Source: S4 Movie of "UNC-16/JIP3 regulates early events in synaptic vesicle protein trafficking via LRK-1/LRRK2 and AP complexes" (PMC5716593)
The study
The authors use live worms to ask how synaptic vesicle proteins are sorted into transport carriers in the neuronal cell body and sent along the neuron's process. They compare wild type with mutants, including mutants of unc-16, which encodes the scaffold protein UNC-16/JIP3.

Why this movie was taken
It shows carriers in the process of a PLM neuron (a touch receptor neuron) in an unc-16(tb109) L4 animal; tb109 is an early stop mutation. A companion movie shows wild type. The only marker is GFP::RAB-3, a synaptic vesicle protein tag, shown as white on black. Single panel, with the process running horizontally. The worm was anaesthetised with levamisole and filmed on a spinning disc microscope at 100X. The legend gives 5 frames per second for 3 min, but this file has only about 119 frames, so the real time between its frames is unsure. No clock or scale bar is seen in the frames supplied; the direction of the cell body is not marked.

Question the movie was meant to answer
What do the GFP::RAB-3 carriers in the PLM process of this mutant look like, in size and shape, and how do they move?

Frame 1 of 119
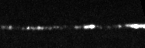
The PLM touch neuron sends a long, thin process forward from its cell body in the tail, and its synapses lie far from where their proteins are made. The cell body therefore packs synaptic vesicle proteins into membrane carriers, which motors haul along the microtubules. Other work shows that the kinesin-3 UNC-104/KIF1A drives most outward transport of these carriers and that dynein brings cargo back (PMC4199485), but also that carriers formed in unc-16 mutants do not depend on UNC-104 alone (PMC11081264). RAB-3 is a small GTPase on vesicle membranes, so GFP::RAB-3 reports where this membrane is, but not what else it carries. UNC-16/JIP3 links motors to cargo and, in other studies, also helps sort proteins into carriers and limits organelles such as mitochondria in the process (PMC5997755). This animal has an early stop in unc-16, so the movie asks what carriers form without the normal scaffold and how they travel.

At the start, the process holds RAB-3 membrane in very uneven amounts: small, dim puncta, some nearly touching, lie on both sides of a bright elongated body in mid-process, most of them on the side away from a still longer body at the edge of the field. The long bodies could be enlarged or tubular carriers, or many vesicles clustered at a stall; saturation and the resolution limit hide the difference. A single frame cannot show which are moving, and abnormal size needs the wild-type comparison.

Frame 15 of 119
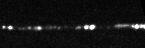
The neuron is moving a long, thin RAB-3 carrier out of the large accumulation at the edge of the field. Its tip creeps away by about two thirds of the carrier's length, the stretch behind it dims and narrows, and by now a dark gap separates it from the bright, stationary membrane it left. On the way it covers the place of a small punctum that lay just ahead in the first four frames. A motor pulling on one end could draw out such a tubule until it breaks free, but a tubule already lying across the accumulation could also have slid clear. Its fairly even outline and joint movement favour one elongated carrier, though a tight train of vesicles could look the same. Measured before the display saturates it, it is about six times as long as an isolated punctum. With the cell body unmarked, neither kinesin nor dynein can be assigned.

The elongated body in mid-process now resolves into two round, stationary neighbours, so it was probably two clusters rather than one tubule. They and the pair at the far end sharpen abruptly at frame 5, just as the punctum ahead of the tip fades, so focus probably explains much of that change. The dim puncta between shift only modestly.

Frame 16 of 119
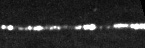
The long RAB-3 carrier keeps moving away from the large accumulation. Its trailing end retreats slightly even though the brighter display should make it look longer, and its leading end advances about as far. The whole body therefore travels as one piece with the gap behind it intact, which supports a separated carrier more than a tubule still being drawn out. A single small step cannot show whether a motor is hauling it steadily or in short runs.

The neuron has not gained RAB-3: the background and every carrier brighten together, so this is a change in exposure or display scaling. That boost reveals faint puncta between the large bodies, so small amounts of RAB-3 membrane occupy stretches that had looked nearly empty. The two mid-process clusters blur together through saturation without visibly moving, so the earlier "sharpening" may also have come partly from scaling, and apparent carrier size must be read with caution.

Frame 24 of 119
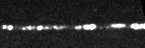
The long RAB-3 carrier makes a short run and then stalls. It slides farther from the large accumulation until about frame 19, then holds its place, stopping short of the big mid-process cluster. Its length stays nearly constant through run and pause, further evidence that it is one separated body, a tubule or a tightly bound group, rather than vesicles moving independently. Its motors may have let go or be pulling against each other, or something in the process may block it; GFP::RAB-3 cannot distinguish these.

Smaller carriers are busier. The elongated cluster on the far side resolves into a round body with a small punctum beside it, looks elongated again at frame 23, then returns to a round body. Small carriers are probably detaching from, meeting or passing a nearly stationary cluster, so part of its apparent length was overlap, not one large carrier. Nearby puncta also merge and separate, but identities are lost when they touch, so fusion or fission cannot be claimed. The largest clusters barely move.

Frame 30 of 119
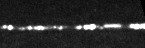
The long RAB-3 carrier ends its pause and runs again, in the same direction as before, toward the big mid-process cluster. Both ends shift a little at first, then its leading end speeds up while the trailing end lags and hardly moves in the last step. The joined signal therefore becomes longer by nearly a quarter and slightly dimmer. That need not mean a motor is stretching it: the lagging rear edge now lies exactly where a small punctum sat before the carrier came over it in the first frames. The carrier is probably running on at unchanged length and starting to uncover that resting punctum, although stretching of a flexible tubule pulled from the front is not excluded. The restart shows that whatever stopped it was temporary.

Ahead of it, two faint puncta draw together and a brighter one lies just before its tip, perhaps moving independently. The mid-process cluster stays put, while small carriers beside it and around the far-side body keep overlapping and separating, as before.

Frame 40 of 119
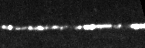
The long RAB-3 carrier runs on until its front reaches the mid-process cluster, and the two now form one unbroken stretch of signal. This could be contact, overlap or fusion; the cluster itself stays put. The rear jumps forward at frame 31, leaving a small punctum where it had been, then advances more slowly. That punctum occupies the same place as the one seen in the first frames before the carrier arrived. The carrier therefore most likely passed over resting membrane and uncovered it, rather than stretching and losing its tail, and a membrane body can sit in its path without stopping it.

Other small puncta lie between carrier and cluster and touch each in turn, so this RAB-3 membrane is not an impassable block either. Another punctum appears briefly beside the large accumulation around frames 32–33, and the uncovered one later brightens, perhaps because a small carrier joined it. Around the far-side body, small puncta keep separating and overlapping while the body stays in place, so large, nearly fixed deposits and mobile carriers share this mutant process.

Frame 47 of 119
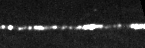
The long RAB-3 carrier keeps travelling into the stretch of process occupied by the mid-process cluster. A slight notch still divides the two at frame 41, so contact at frame 40 did not mean fusion. Its rear then advances in small, fairly even steps and the joined signal shortens by nearly a third, while the cluster's far edge stays put. The carrier is therefore probably sliding alongside the cluster on neighbouring microtubules, or docking with or merging into it. Saturation hides its front, and only its emergence on the far side would show that it passed.

Small carriers travel the same way. A faint punctum behind the carrier follows and closes the gap, while the brighter one near the large accumulation stays. Another leaves the cluster's far side, moving faster than the long carrier, so the cluster does not halt all traffic beyond it. It could have passed the cluster, budded from it, or been waiting there. The far-side body lengthens, probably by overlap with a small neighbour.

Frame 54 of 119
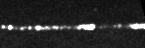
The long RAB-3 carrier has now been drawn completely into the stretch held by the mid-process cluster and the small punctum resting beside it. Its tail advances in fairly even steps through frame 53 and moves less in the last one, leaving the cluster blunt-ended where the tail had projected. As the tail goes in, the gap that had separated the cluster from its neighbouring punctum fills with membrane, and the cluster's own signal is a little stronger than before the carrier arrived. If the carrier has kept its length, its front should lie at about that gap, so it is probably spanning the cluster while still moving, and no hidden pause is needed. The outer edge of the joined signal has not advanced, however, so the carrier could still be docked or fused.

The faint punctum that had been catching up touches the tail, then stays in place as the tail moves on. It either stalled separately or lost a brief attachment, so it was not a firmly joined part of the carrier.

Beyond the cluster, small carriers spread apart, and the far-side body becomes round again as neighbouring puncta separate, supporting overlap as the cause of its lengthening.

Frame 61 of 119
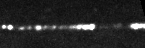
A bright, tapered RAB-3 carrier now emerges from the far side of the mid-process cluster, very probably the long carrier that slid in from the other side. A dim tip shows first at about frames 56–57, and a broader front follows, farther out with each frame to frame 60, while the cluster's opposite edge stays fixed. The timing fits simple passage: the front appears only a few frames after the tail went in, about as soon as a body of the carrier's length moving at its earlier pace should reach this side, or a little sooner. So it need not have paused within the cluster. However, motors could instead be pulling a tubule from the cluster itself, perhaps after fusion. Without a visible rear end, passage is not proven.

By frame 61 the projection looks dim and broken, but puncta along the whole process blur with it, so a focus change is likelier than membrane loss. The cluster now shows lobes, as expected of several packed bodies.

Small carriers ahead regroup over short distances, while those nearer the large accumulation stay in place, so movement remains patchy along this mutant process.

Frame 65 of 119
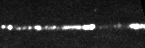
The front of the long RAB-3 carrier keeps advancing beyond the mid-process cluster, while a narrow notch opens behind it at about frame 62 and persists. The notch is not the carrier's rear: it does not move, and it lies just where a gap separated the cluster from a small resting punctum before the carrier arrived. The stretch from notch to front therefore probably contains that punctum as well as the carrier, whose rear is still hidden over it, so its extra length does not show stretching. Reappearance of the old gap, with the cluster keeping its compact two-lobed form, fits a carrier that has passed along the cluster and is leaving it. A tubule drawn from the cluster, or a row of vesicles, remains possible; a thin connection could also go unresolved.

Focus returns as puncta sharpen along the process, supporting the view that the earlier dim, broken look was not membrane loss, but it also exaggerates the front's advance.

The front reaches where a faint punctum lay, and another faint punctum now sits just ahead of it. Beyond the far-side body, an elongated spot resolves into two puncta, one farther outward, while the largest bodies stay put.

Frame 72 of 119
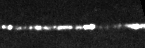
The long RAB-3 carrier is now clear of the mid-process cluster, with both ends visible from about frame 68. It runs forward mostly between frames 66 and 69, then barely advances through frame 72. A dark gap opens behind its rear, uncovering the small punctum that rested beside the cluster before the carrier came. The carrier is now about as long as before it entered, and the cluster's signal, slightly raised during the crossing, has fallen back to its earlier level. It therefore seems to have carried its membrane through rather than leaving it in the cluster, which makes passage clearly likelier than fusion, although some exchange would go unnoticed. The uncovered punctum then lengthens toward the carrier, as if a small part of it were following.

Ahead, a brighter punctum moves toward the far-side body, while a dim one remains just before the stalled tip. The large accumulation extends a tapered end in the same direction, perhaps another carrier being pulled out, but it is still attached.

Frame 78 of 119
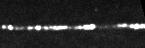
The large accumulation has released a second elongated RAB-3 carrier, travelling the same way as the first but about two thirds as long and dimmer. The tapered tip noted earlier advances until frame 75, reaching a dim punctum ahead; the base then narrows at frame 76 and a gap opens by about frame 77. Afterwards the rear moves forward while the front edge only creeps, so the signal shortens. Motors may have stretched and severed a tubule whose rear then recoiled, but the front edge lies on the resting punctum, so part of this apparent compaction may be overlap. A carrier from outside the field could also have slid past the accumulation, as the first probably did at the mid-process cluster. Either way, the accumulation remains largely in place but does not stop all traffic.

The first carrier resumes moving: both ends advance by about a third of its length, and its front overlaps the punctum that had lain ahead. That punctum was therefore not a lasting block. A faint punctum trails it, while brighter material stays against the cluster. Beyond, two small puncta draw together beside the fixed far-side body.

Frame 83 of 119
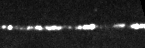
The first long RAB-3 carrier keeps running toward the far-side body. Its front and rear advance together in fairly even steps, and its length stays close to constant after frame 79, as expected if motors haul one coherent body. The small punctum ahead stays in place until the front reaches and covers it around frame 82. Passage, docking and fusion look alike at this stage. Another faint punctum behind the carrier also stays put and ends brighter, so it is not being towed at present.

The far-side body lengthens slightly toward the approaching carrier, probably because a small carrier overlaps it, but a narrow gap still separates the two.

The second carrier moves slowly farther from the large accumulation. Its dim, tapered tip lies where a faint punctum had been resting just ahead, so most of its slight lengthening is probably overlap rather than a tubule being stretched. The large deposits remain almost fixed.

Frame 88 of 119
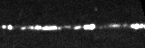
The second RAB-3 carrier moves on unevenly and leaves part of its rear behind. It barely advances through frame 85; from frame 86 the front pulls ahead while a faint punctum stays near the old rear, and the gap between them widens. No punctum was resting at that spot before this carrier came, so here the tail probably did come off, either broken under tension or separated from a loose train of vesicles. The carrier's bright rear also dims, probably because membrane spreads or divides, though focus could contribute.

The first carrier nearly stalls, then its front closes the gap to the far-side body around frame 87. Its rear advances sharply at frame 88 and uncovers a small punctum close to where one lay before, as it did at the mid-process cluster. Contact does not yet show passage, docking or fusion.

The brighter material beside that cluster now separates and sets off in the same direction, as a short carrier released from or passing the cluster. Beyond the far-side body, a small punctum appears and brightens, probably by regrouping, while the large deposits stay fixed.

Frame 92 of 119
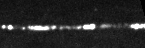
The first RAB-3 carrier is sliding into the far-side body much as it slid along the mid-process cluster. Its rear moves steadily forward, fastest around frame 90, while the body's outer edge holds until frame 91 and the body itself brightens. At frame 92 the signal extends beyond that edge, reaching where a small punctum lay. The carrier's front may be emerging, or it may have overlapped that punctum; docking or fusion is not excluded. Around frame 90 its tail exposes a bright punctum that then hardly moves. One rested at this place before the carrier arrived, so the carrier again probably passed over standing membrane rather than shedding it.

The second carrier runs again, travelling about its own length to just short of the mid-process cluster. It looks longer at frame 90, probably through overlap with a faint punctum ahead, then compact again, while the punctum it left behind dims or disperses; the whole process looks softer at frame 91, so focus may contribute.

The short carrier leaving the cluster proves to be composite: one punctum stays near the cluster while fainter membrane spreads ahead. The mid-process cluster and large accumulation stay fixed.

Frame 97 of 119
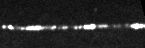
The first RAB-3 carrier is now crossing the far-side body, with membrane on both sides of it. Its rear advances through frame 94, and by frame 95 a compact signal about a fifth shorter spans the body and the place of the dim outer puncta. The body is then about a third brighter than before the carrier arrived, as expected if the two overlap. The punctum exposed behind it at frame 95 again lies where one rested earlier, and the dim strand that follows is probably a row of such small puncta rather than a tail thinning under tension. At the opposite end, bright membrane covers the outer puncta by about frame 94, then creeps on. The front is probably pushing through, but no separate carrier has emerged, so docking or fusion remains possible.

The second carrier stays nearly stalled before the mid-process cluster, then steps closer at frame 97, still with a narrow gap. It brightens without a clear source, perhaps through focus or compaction. The faint punctum it left behind reappears and drifts back toward the large accumulation, against the long carriers, so small pieces can travel the other way, probably by an opposing motor.

Beyond that cluster, the punctum I called single resolves into two, one staying close and the other edging outward. Fainter membrane ahead regroups, while the cluster itself stays fixed.

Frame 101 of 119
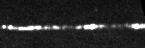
The first long RAB-3 carrier now pushes through the crowded stretch at the far-side body. Its front advances in every frame, covering a small outer punctum, while the inner edge of the joined signal barely moves. By frame 101 a shallow notch separates a long, slender leading part from a rounder lobe, probably the far-side body left behind, whose brightness has returned to about what it was before the carrier arrived. This favours passage, as at the mid-process cluster, though fusion followed by pulling out a tubule remains possible.

The dim strand behind that body resolves into a separate punctum by about frames 98–99, which then stays put, so it was not a continuous tail. A punctum farther back creeps forward, speeds up around frame 100 and joins a nearly stationary neighbour, leaving faint membrane behind. Overlap and fusion look alike.

The second carrier closes the narrow gap to the mid-process cluster at about frame 99. Its rear then draws closer and its visible length shrinks, as if repeating the first carrier's entry, while the cluster's outer edge stays fixed.

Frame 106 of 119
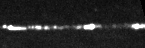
The first long RAB-3 carrier has cleared the far-side body. Its front and rear move outward together, its visible length almost constant through frame 104, while a gap opens behind it and the rounder body stays put. That is the second crowded site it has left as an elongated carrier of similar size, so passage is now much likelier than fusion, though exchange of membrane is not excluded. Its front covers a faint punctum, then meets the next outward body at about frame 104 and overlaps it, and that body brightens by about a quarter. The carrier looks offset from the two bodies, but it follows the same line as the faint membrane that lay along this stretch before, so the offset gives no evidence for a separate track. Behind it, two small puncta remain close to where puncta rested before.

Farther back, an elongated punctum stretches around frame 104 and divides; part apparently moves outward and joins its neighbour, which brightens as the source shrinks.

The second carrier's tail shortens and dims against the mid-process cluster. It is probably sliding in, but the cluster's outer edge holds and nothing emerges, so passage, docking and fusion remain open.

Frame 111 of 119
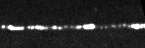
The second RAB-3 carrier finishes drawing into the mid-process cluster. Its tail persists through frame 108, shortens at 109 and is gone by 110, leaving the cluster blunt-ended, as after the first carrier's entry. The outer edge barely moves and no carrier has emerged. This carrier is shorter than the cluster and its neighbouring punctum together, so it could lie hidden there while still moving; passage, docking and fusion all remain possible.

The first carrier slides farther along the next outward body: its rear advances in small steps while the front edge of the joined signal holds, shortening it. The outermost punctum creeps ahead and opens a wider gap.

Small carriers move less uniformly. The punctum behind the far-side body divides at about frame 107. One part joins that body, making it longer, while another punctum appears nearer the inner neighbour and seems absorbed into it by frame 110. That suggests some movement toward the large accumulation, possibly by opposing motors, though the neighbour could have released and recaptured it. Faint puncta near the accumulation sharpen, perhaps through focus.

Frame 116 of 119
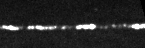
The first long RAB-3 carrier is probably pushing past its third crowded site. Its rear keeps advancing in small steps, while from frame 113 membrane reaches out from the other side of the outward body, bridges to the outermost punctum and forms one tapered signal by frame 115. That fits a front emerging, although the punctum may have joined the body itself.

The second carrier may be starting to emerge from the mid-process cluster. Signal fills the gap to the small punctum beside it at frame 112 and brightens into a saturated lobe, while both ends of the joined signal hold nearly still. A punctum merely drawn back would have pulled the outer edge in.

Between these sites, a small punctum steps gradually toward the mid-process cluster, against the long carriers. This strengthens the hint of two-way traffic, probably by opposing motors. Its former neighbour instead stretches toward the far-side body at frame 116, leaving a small punctum near its old position.

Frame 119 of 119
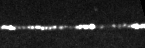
The first long RAB-3 carrier keeps pushing through the outermost crowded site. Its rear steps forward at frames 117 and 118, then nearly stops, while the front of the joined signal advances once and then lies at the limit of the field. The signal shortens without a carrier separating, and any front beyond this point would be out of view, so this third passage stays unproven. The second carrier also remains hidden: the mid-process cluster's outer lobe barely advances by frame 119.

Small carriers are livelier. One of the paired puncta beyond the far-side body stretches outward and leaves a fainter piece ahead by frame 119, consistent with splitting. The stretched membrane behind that body resolves into a row of puncta, favouring several small carriers over one tubule. The punctum I had moving toward the mid-process cluster now edges outward, so it probably changed direction, as opposing motors could allow.

Overall, this mutant process carries long carriers that run, pause and squeeze past nearly fixed deposits, alongside small puncta; abnormality needs the wild-type movie.

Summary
The PLM neuron supplies distant synapses by hauling membrane carriers along microtubules; GFP::RAB-3 marks some of that membrane. This unc-16 mutant process keeps at least three large RAB-3 deposits almost fixed while other carriers move between them. Times are frame numbers, because the real interval is unsure. A long carrier was clear of the large edge accumulation by frame 15, paused around frames 19–25, and reached the mid-process cluster at about frame 40. Its tail was hidden there by frame 54, a front emerged on the far side from about frame 57, and the rear was clear by frame 68. It met the far-side body around frame 87, left it by about frame 104, and was still overlapping the outermost bodies, at the limit of the field, at frame 119. Over frames 16–119 it advanced about eight times its own length. A second, shorter and dimmer carrier left the accumulation by about frame 77 and disappeared into the mid-process cluster by frame 110. Small puncta shifted, overlapped and separated throughout, mostly over short distances. Motors probably drive the runs, but the movie identifies none of them.

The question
Largely answered for shape and movement. The carriers are mixed: small round puncta near the resolution limit, and elongated carriers, the first about six times an isolated punctum's length where neither is saturated (frames 9–15) and the second about two thirds as long as the first. Large bright deposits hardly move. Long carriers run, pause and restart in one direction. Most of their apparent stretching and shortening comes from overlap with small puncta resting in their path (frames 30, 65, 95). They probably slide past deposits (frames 54–68, 87–104): each deposit brightens while the carrier overlaps it and falls back afterwards, and the carrier comes out at a similar length. Small puncta sometimes move the opposite way (frames 88–97, 106–116). In the wild-type companion movie, PLM carriers are small puncta moving both ways, typically about a third the displayed length of this long carrier, and no comparably long body travels along the process. The long carriers therefore look mutant-specific, though one animal of each cannot establish it. Saturation, the resolution limit and unsure timing prevent true widths or speeds, and a tubule cannot be told from a tight vesicle train.

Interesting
1. Long carriers probably pass fixed deposits without losing much membrane. The deposits may sit beside free microtubule tracks rather than block them. Fairly confident for the first carrier's two passages, because its length and the deposits' brightness return to their earlier values; some exchange of membrane is open. Test: photoconvert one carrier and follow its colour through a deposit, with electron microscopy of the deposits.

2. Puncta left behind long carriers mostly lie where puncta rested before the carrier came, near the accumulation, around the mid-process cluster and near the far-side body. Carriers therefore seem to run over standing membrane and uncover it, and shedding is not needed. One exception trails the second carrier from frame 86, where nothing had been visible, and may be a real fragment. Fairly confident of the uncovering, low confidence in the fragment. Test: photoconvert a carrier's tail and see whether any of it stays behind.

3. Both long carriers leave the same accumulation in the same direction, while some small puncta move the other way. The companion PLM movies that show a cell body place it on the accumulation's side of the field. If this one was filmed the same way, the long carriers run outward, but nothing here proves it. Other work finds that carriers in unc-16 mutants do not depend on UNC-104 alone (PMC11081264), so even outward runs need not be kinesin-3's work. Moderately sure of the directions, unsure of source and motor. Test: mark the cell body, bleach the accumulation, and image long carriers in unc-16 animals that also lack UNC-104 or dynein function.

